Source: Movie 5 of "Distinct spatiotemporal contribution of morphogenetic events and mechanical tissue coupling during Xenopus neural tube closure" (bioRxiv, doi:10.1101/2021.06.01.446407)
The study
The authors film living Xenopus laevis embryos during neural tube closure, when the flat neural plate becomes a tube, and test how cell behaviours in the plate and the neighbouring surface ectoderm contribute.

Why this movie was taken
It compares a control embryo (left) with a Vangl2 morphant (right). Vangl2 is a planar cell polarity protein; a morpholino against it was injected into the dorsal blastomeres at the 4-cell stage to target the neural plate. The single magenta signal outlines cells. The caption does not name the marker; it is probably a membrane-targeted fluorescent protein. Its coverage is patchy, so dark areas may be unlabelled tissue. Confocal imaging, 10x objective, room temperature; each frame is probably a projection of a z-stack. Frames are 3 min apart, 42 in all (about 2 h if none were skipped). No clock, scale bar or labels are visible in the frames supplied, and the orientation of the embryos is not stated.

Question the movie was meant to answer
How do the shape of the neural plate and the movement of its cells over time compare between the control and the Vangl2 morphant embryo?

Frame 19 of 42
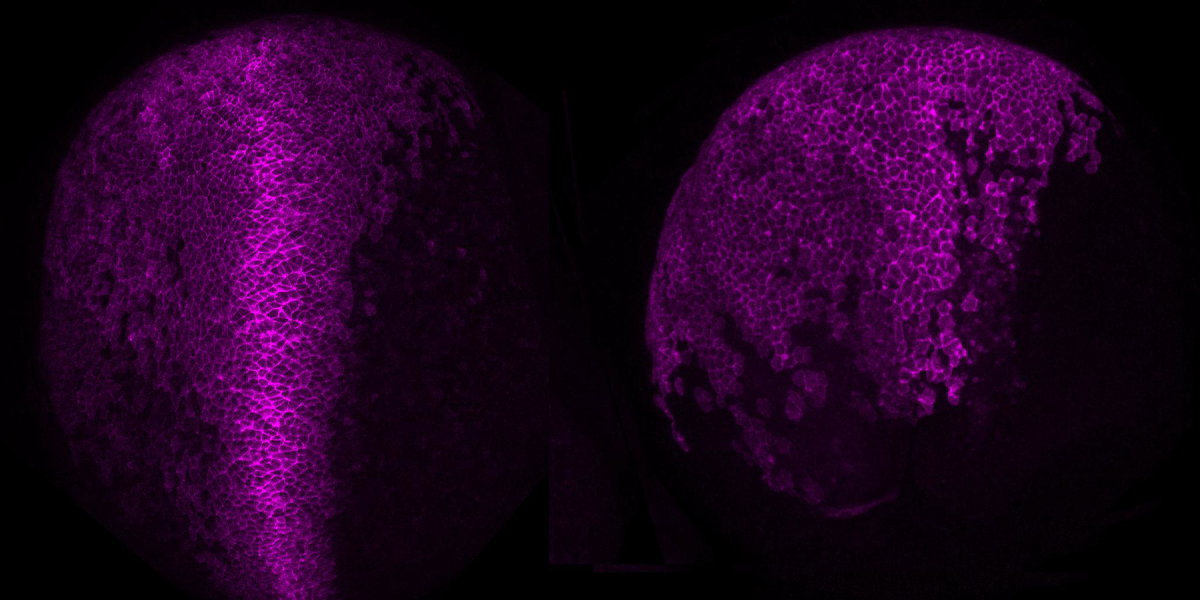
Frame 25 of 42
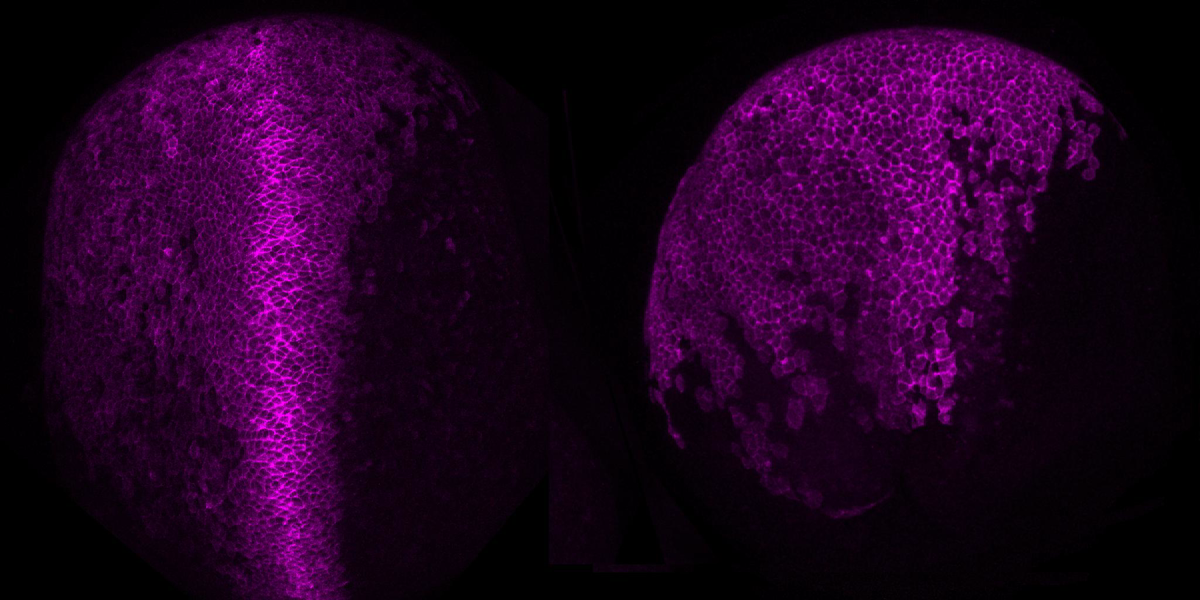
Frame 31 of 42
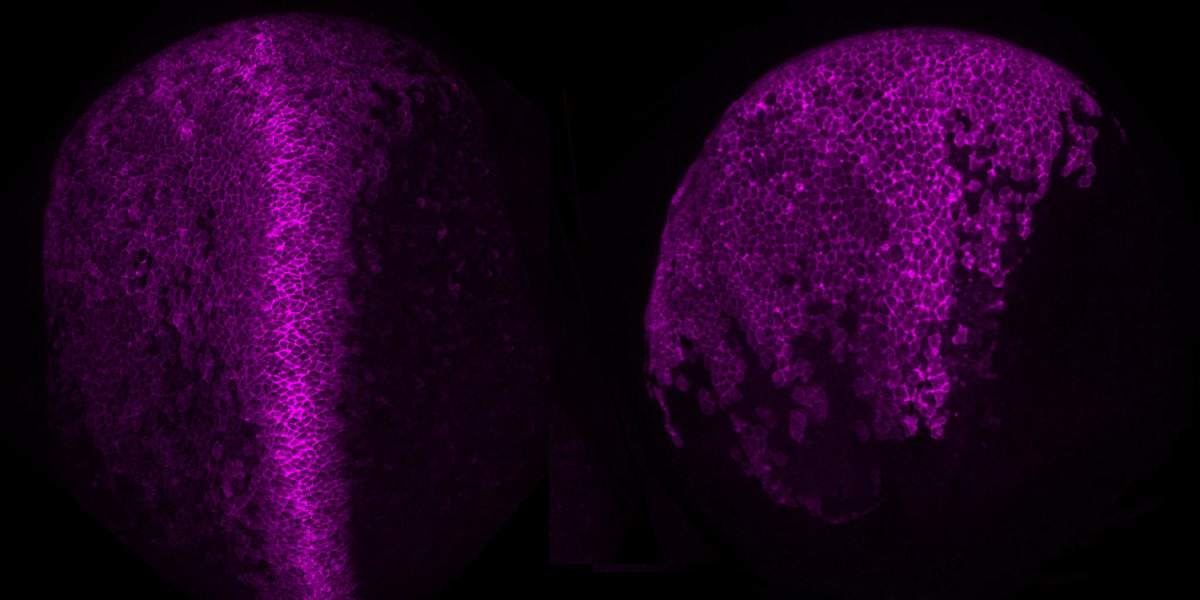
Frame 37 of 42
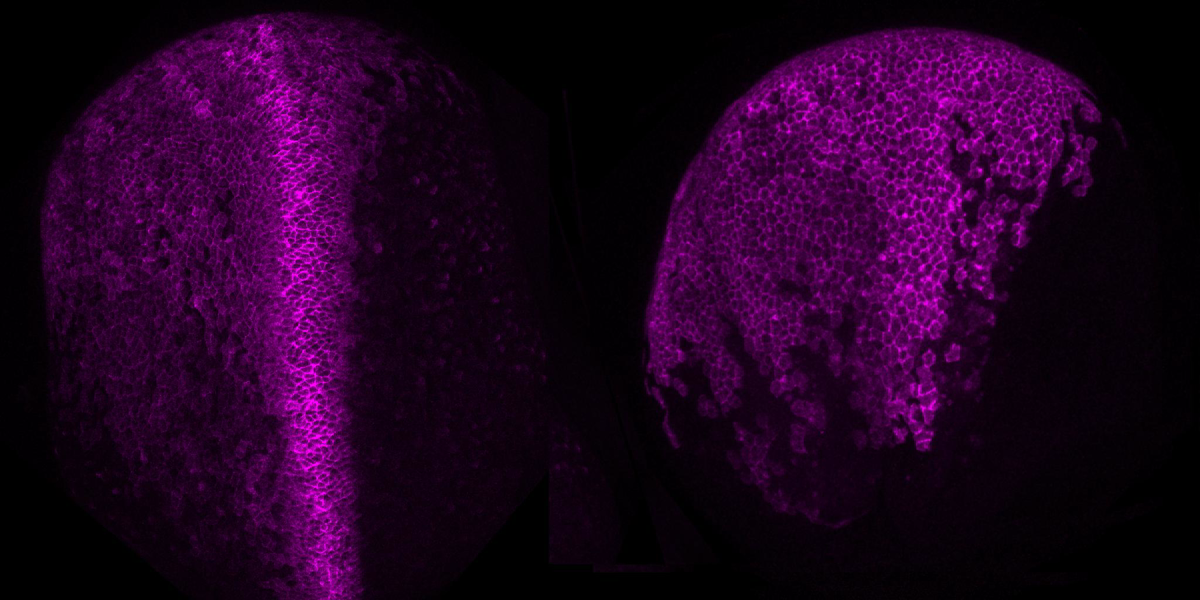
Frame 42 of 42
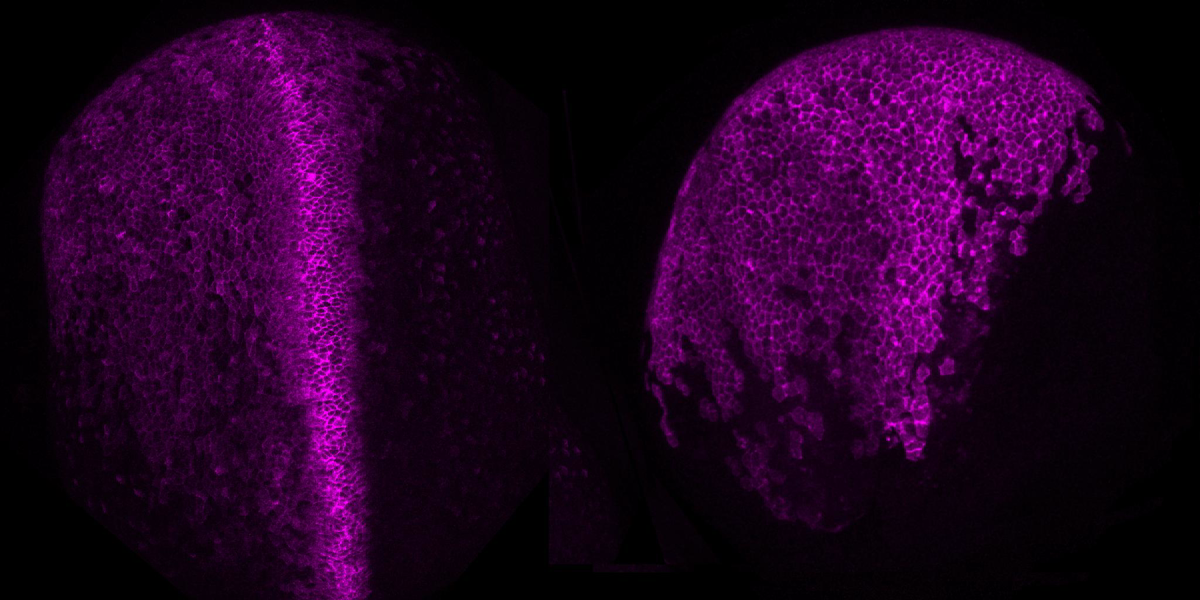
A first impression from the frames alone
A rounded domain of small, dim cells becomes distinct within the large-celled morphant field. The notes call the morphant field uniformly large and rounded, but the later frames show a roughly round area of finer, dimmer outlines, bordered by larger, brighter cells toward the head and toward the bright patch. It is faint early and clearest from about frame 24. In the control, the cells lateral to the midline are also small. My inference is that this may be a lateral neural plate domain that kept its fate and small apices but stayed broad because it could not converge. Vangl2 loss would then leave regional apical size patterning partly intact while changing the domain's shape. Alternatives are a shallow depression, a clone that inherited less marker, or deep-layer cells showing through.

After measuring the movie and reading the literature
Dim patch looks like uneven label, not smaller cells
The rounded dim patch in one Vangl2-depleted frog embryo is really there, but it is present from the first frame, moves with the tissue and shows no consistent reduction in cell size, so it is most likely a group of cells that inherited less fluorescent label.

Not testable here: the cause of the dimness and the identity of the cells. There is no z-stack, co-injected tracer or neural marker, and one embryo carries the claim.

In Vangl2-depleted frog embryos the neural plate fails to narrow. The first reader saw a rounded area of small, dim cells emerge within it and suggested lateral neural plate that had kept small apices. I tested dimness, emergence and cell size separately.

The dim area is real. It does not emerge: following the same tissue, its brightness relative to the bright stripe stays between 0.61 and 0.67 in 42 of 42 frames. The embryo brightens overall, so a constant ratio looks like growing contrast. The pattern travels with the cells: early brightness predicts late brightness with r=0.89 along tissue paths and 0.55 at fixed positions, which argues against fixed shading.

Cell size gives no consistent small-celled domain, though not every comparison agrees. After curvature correction, patch cells are larger than stripe cells and posterior cells in 42 of 42 frames. Uncorrected, they are a median 4% smaller than stripe cells (smaller in 31 of 42). Against my reading, corrected areas are below the headward border in 42 of 42 frames, median ratio 0.84, although uncorrected areas are smaller in only 12. That border is steeply tilted, where correction is least reliable, and its ratio is nearer 1 late than early. A position grid shows no size step at the brightness border. Segmentation ignored dimming and recovered an imposed 0.81x area as 0.82x.

The best explanation, an inference at about 80%, is uneven inheritance of injected membrane-GFP message. The two other embryos in Movie 6 also have irregular bright and dim areas, elsewhere, and in the one other morphant dim cells are no smaller. Outlines in the patch are as narrow as in the stripe, against simple defocus, but their contrast is lower in 5 of 5 frames, so a tissue-carried depression remains possible at about 12%.

The source paper partly covers this. Fig. 3A appears to show this embryo with the dim area from 0 min, inside the authors' plate boundary. Thus a broad, unconverged plate here is reported, while regional apical size is not plotted in Figs 3 or 5, and Supplementary Figs 1-4 show other embryos. The nearest opened paper reports that vangl2 knockdown lowers apical heterogeneity and enlarges apices (PMC10733383), compatible with near-uniform sizes.

I would not pursue the reported domain.

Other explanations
1. Lateral neural plate that kept small apices (first reader), about 5%. FOR: the authors' boundaries enclose the patch; corrected area below the headward border in 42 of 42 frames. AGAINST: corrected area above the stripe and posterior in 42 of 42; no size step at the brightness border. Needs a neural marker and surface height; neither can be had here.
2. Shallow depression or greater depth, moving with the tissue, about 12%. FOR: a projection cannot separate height from label; outline/interior contrast is lower, 5 of 5 frames. AGAINST: outline width is not greater; the ratio is constant for two hours. Needs the z-stack.
3. Deep-layer cells showing through, about 2%. AGAINST: one continuous polygonal mesh.
4. Fixed illumination shading, about 1%. AGAINST: r 0.89 along tissue paths against 0.55 at fixed positions.
Morpholino dose could vary along with label; untested. Across all segmented cells, area barely tracks brightness (Spearman -0.03 at frame 24, -0.11 at frame 42).

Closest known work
PMC10733383 (opened by passages), the nearest: vangl2 morpholino (9 embryos) reduced apical-size heterogeneity in the Xenopus neural plate, and mosaic depletion enlarged apices cell-autonomously. Same organism, protein and measured quantity; it compares depleted with control cells, not a dim patch with its surroundings. Near-uniform sizes here are compatible with it but do not test it.
PMC9340557 (opened by passages): published version of the source; same failure of junction shrinkage and fold movement; no such domain in the passages read.
PMC4467192 and PMC6115189 (not opened; abstracts): localisation and dynamics of planar polarity proteins; different question.
Left as new: nothing I would claim.

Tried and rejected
Raw contrast suggested finer cells; local contrast normalisation removed most of that impression. A 40-px position grid gave no size step at the brightness border. At similar tilt (frames 30-42), dim cells were larger or equal in 3 of 4 tilt bins; in the steepest, dim 135 and bright 154, against my reading. Brightness thirds in the morphant: dim 119, bright 108 px2 at frame 42. Control lateral against midline cells at frame 1 were 84 and 75 px2; the control's later frames are confounded by folding and were not used. Saturation is small (about 20-110 pixels per frame) and no repeated frames were found. Outline width was tested for defocus and was not broader; outline contrast was lower and is reported against me.

